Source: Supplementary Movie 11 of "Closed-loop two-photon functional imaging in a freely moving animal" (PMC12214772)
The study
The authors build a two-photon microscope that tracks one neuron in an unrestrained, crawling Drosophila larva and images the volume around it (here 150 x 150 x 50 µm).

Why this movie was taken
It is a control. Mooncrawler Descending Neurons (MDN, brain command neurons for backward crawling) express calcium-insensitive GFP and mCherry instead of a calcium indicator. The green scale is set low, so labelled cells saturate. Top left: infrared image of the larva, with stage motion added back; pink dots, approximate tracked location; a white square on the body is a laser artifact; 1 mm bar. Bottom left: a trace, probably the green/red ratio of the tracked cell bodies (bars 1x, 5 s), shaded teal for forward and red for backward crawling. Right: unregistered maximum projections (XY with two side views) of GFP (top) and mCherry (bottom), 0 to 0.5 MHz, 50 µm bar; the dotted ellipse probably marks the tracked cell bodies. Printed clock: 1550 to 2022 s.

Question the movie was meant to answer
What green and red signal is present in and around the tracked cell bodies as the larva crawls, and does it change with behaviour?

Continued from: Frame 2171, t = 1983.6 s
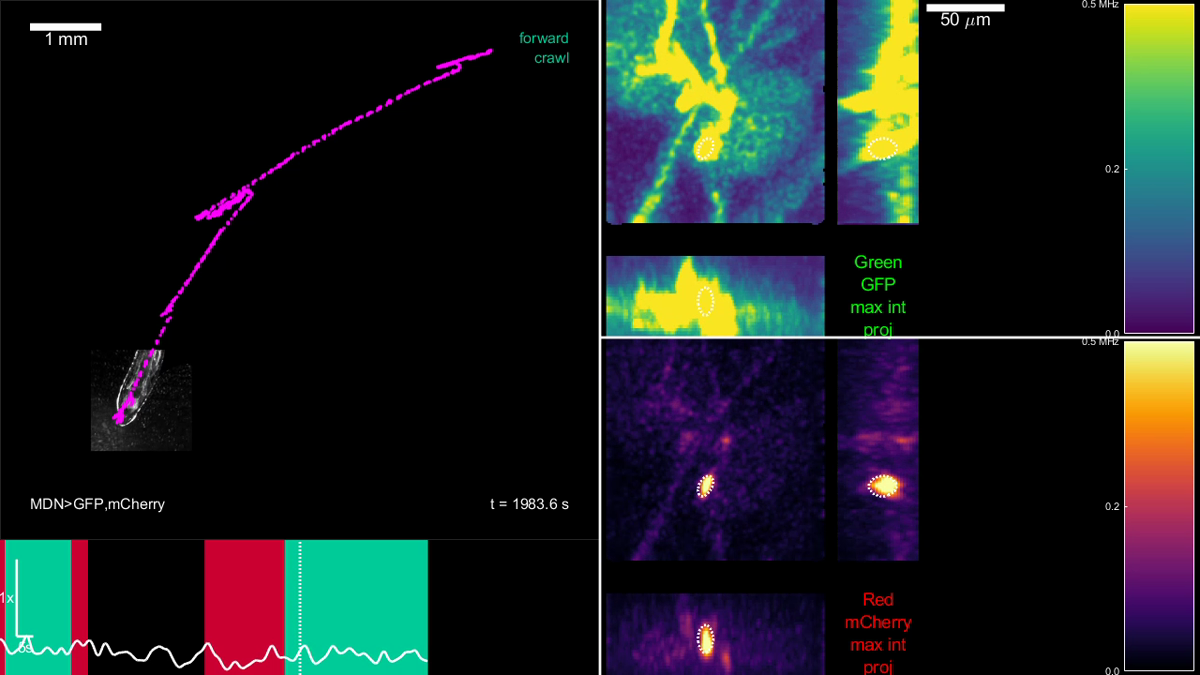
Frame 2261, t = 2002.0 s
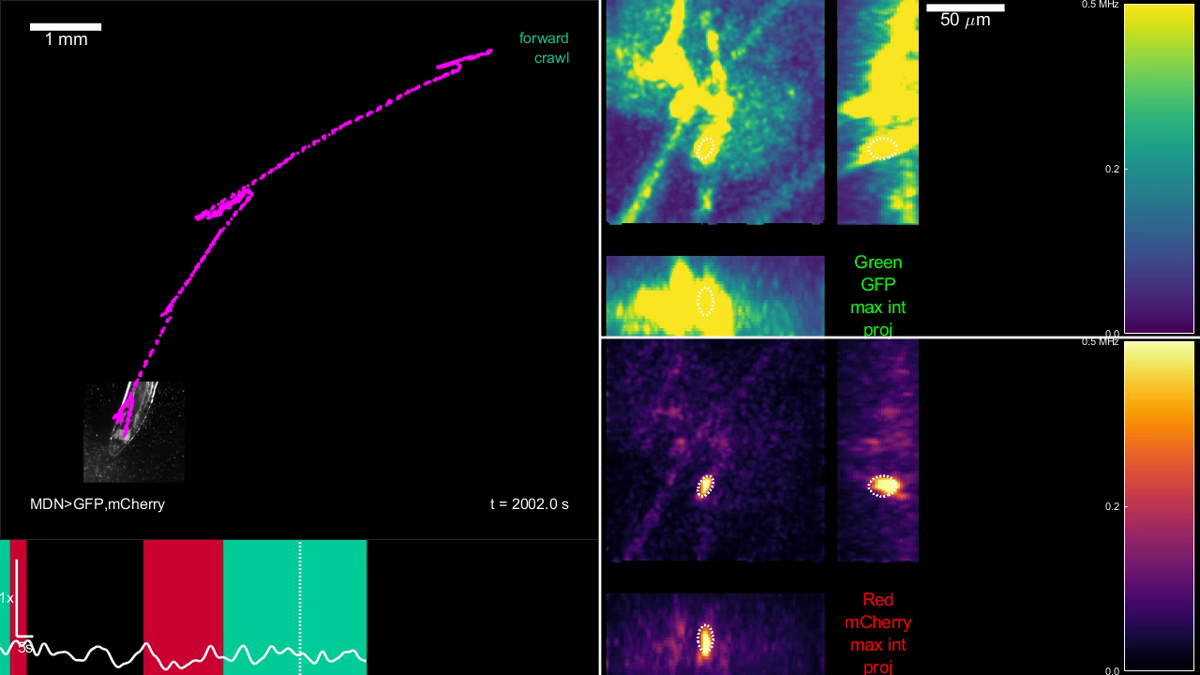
The larva now turns its forward state into travel, though slowly: the tracked position first draws back slightly, then moves forward on a slightly different heading, for a net advance of almost half a millimetre. Its blunt head end becomes tapered and reaches ahead of the brain by about 1996 s, fitting extension after the long pause and backward bout.

The tracked MDN's ratio falls from its modest bump near 1985 s to a low near 1988 s, makes another bump of the same height near 1993 s, then ripples downward, with no step as the larva starts to advance. A calcium indicator might suggest weak rhythmic firing here; without one, the ripples show the size of the residual motion error.

The brain probably shifts or tilts moderately. GFP broadens around the soma and overlying branches near 1996 s, while the finer process beyond the soma nearly vanishes, then returns in beads by 2002 s. mCherry edge voxels at 1996–1999 s again fit uneven sampling. The soma's mCherry dims slightly near 1999 s but stays compact within its ellipse. The long straight process persists throughout, so this displacement is smaller than the earlier rocking.

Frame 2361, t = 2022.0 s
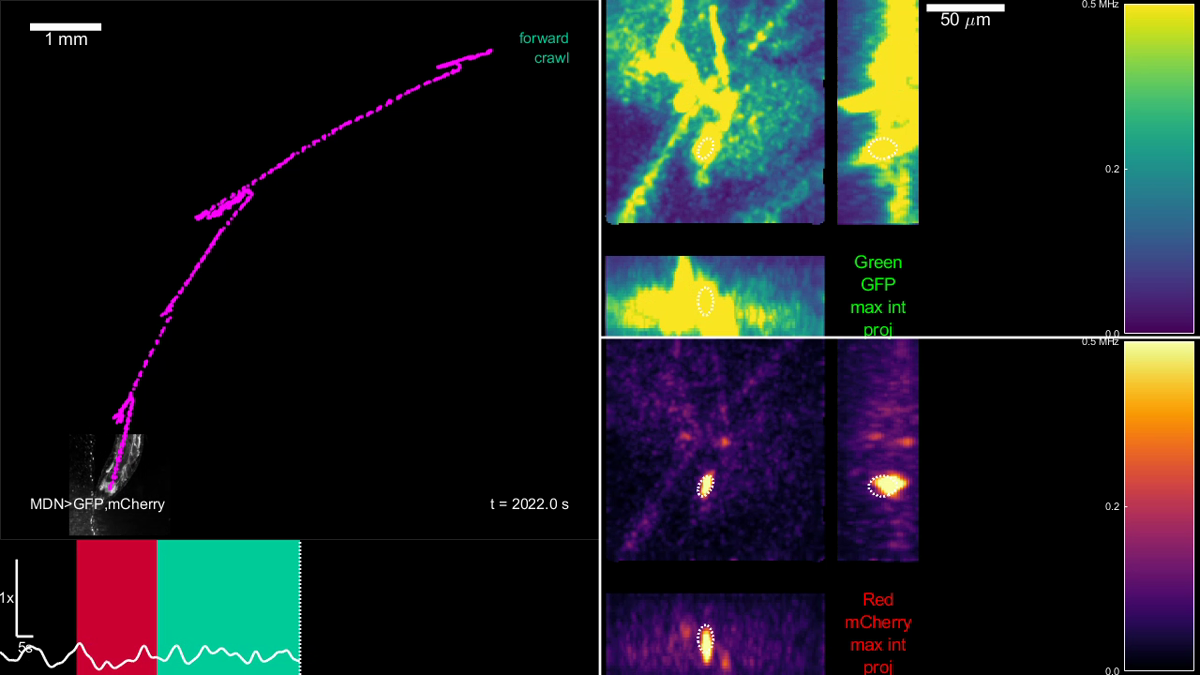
The larva ends the movie in sustained forward crawling, covering about three quarters of a millimetre on its new heading. Its head end is tapered at first and looks blunter by 2022 s beside a row of bright specks, possibly an arena edge, though no response to it can be seen.

The tracked MDN's ratio makes only small ripples, one near 2009 s and a broader one near 2015–2018 s, with no regular stride-like rhythm.

The brain probably shifts and then returns. GFP-rich branches merge and the long straight process fades around 2012–2016 s, while mCherry edge voxels brighten, again fitting uneven sampling. The process is sharp again by 2022 s. The soma's mCherry stays bright but sits slightly off-centre in depth, so tracking holds.

Across the recording, direction alone never fixes the ratio: its average is nearly the same in forward and backward crawling. Movement does leave a mark, because bumps follow most backward steps and two of the largest transients accompany head turns. A calcium signal would have to exceed these, or last longer.

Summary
MDNs are brain command neurons whose firing, in other work, triggers backward crawling. Here they carry GFP and mCherry that cannot sense calcium, so ratio changes probably reflect tissue movement, sampling or imperfect correction. GFP fills two neighbouring somata and their branches, while strong mCherry stays mainly in the tracked soma; the second soma, about 31 µm away, carries a dim mCherry spot.

The larva alternates briefly between directions until 1580 s, then mostly crawls forward, apart from two short backward bouts and a pause, until 1724 s. It backs up in small steps until about 1853 s, turns its head and crawls forward on a new heading, pauses with its head bent from about 1920 s, makes a nearly stationary backward bout (1955–1979 s), and ends crawling forward.

The brain rotates and shifts throughout, by about 45° and 40° during head turns at 1648–1651 and 1846–1852 s and by smaller swings with many backward steps. The ratio usually ripples low, with its largest transients near 1555, 1649 and 1850 s and a plateau until about 1664 s. The soma's mCherry dims at times but recovers within or near its ellipse.

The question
Saturated GFP fills the tracked soma, a second soma and neurites. mCherry is strong in the tracked soma, with only faint signal at the second soma and along branches (1550.0, 1618.0, 2022.0 s). The ratio does not depend consistently on crawling direction: its average differs between forward and backward crawling by only about 0.02 of the 1x bar. It is not independent of movement, however. During the long reversal it rises by about 0.15 of the bar around most of eleven backward steps (1761.2, 1820.4 s), and larger transients, up to about half the bar, accompany two head turns (1654.8, 1871.6 s). It also tends to rise when surrounding tissue brightens in both channels, so the red reference does not cancel everything. In the paper's companion recording with a calcium indicator, the ratio instead stays raised through backward bouts, and other work also reports sustained MDN activity during reversals and no modulation in GFP controls (PMC10303936). Duration therefore separates signal from artifact better than peak height. One larva and GFP saturation limit any firm estimate.

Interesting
1. The larva is scored as backward for about 130 s yet retreats under 1 mm, whereas it advances about 1.5 mm in 19 s around 1894–1913 s. It backs up in steps of about 0.1 mm, mostly 9–14 s apart, and slips forward between them, while forward strides come every few seconds. I am confident of the displacement, not the cause; imaging segmental contractions, with and without the laser, would test it.

2. Three backward bouts (ending at about 1653, 1853 and 1979 s) precede new headings, and head bends accompany at least the first two. Backing up may help the larva reorient, perhaps when the edge of a liquid film reaches its head. This is tentative, from few events; compare heading changes after backward bouts and ordinary pauses, with MDNs silenced.

3. A long straight process passes beyond the MDN branches and appears in both channels, as does a similar tube in the companion calcium recording. Trachea is a good candidate, nerve another, possibly with bleed-through. Confidence is moderate at best; image unlabelled siblings and single-fluorophore larvae, and co-label trachea. Single-fluorophore larvae would also test whether the medial mCherry spots are real.

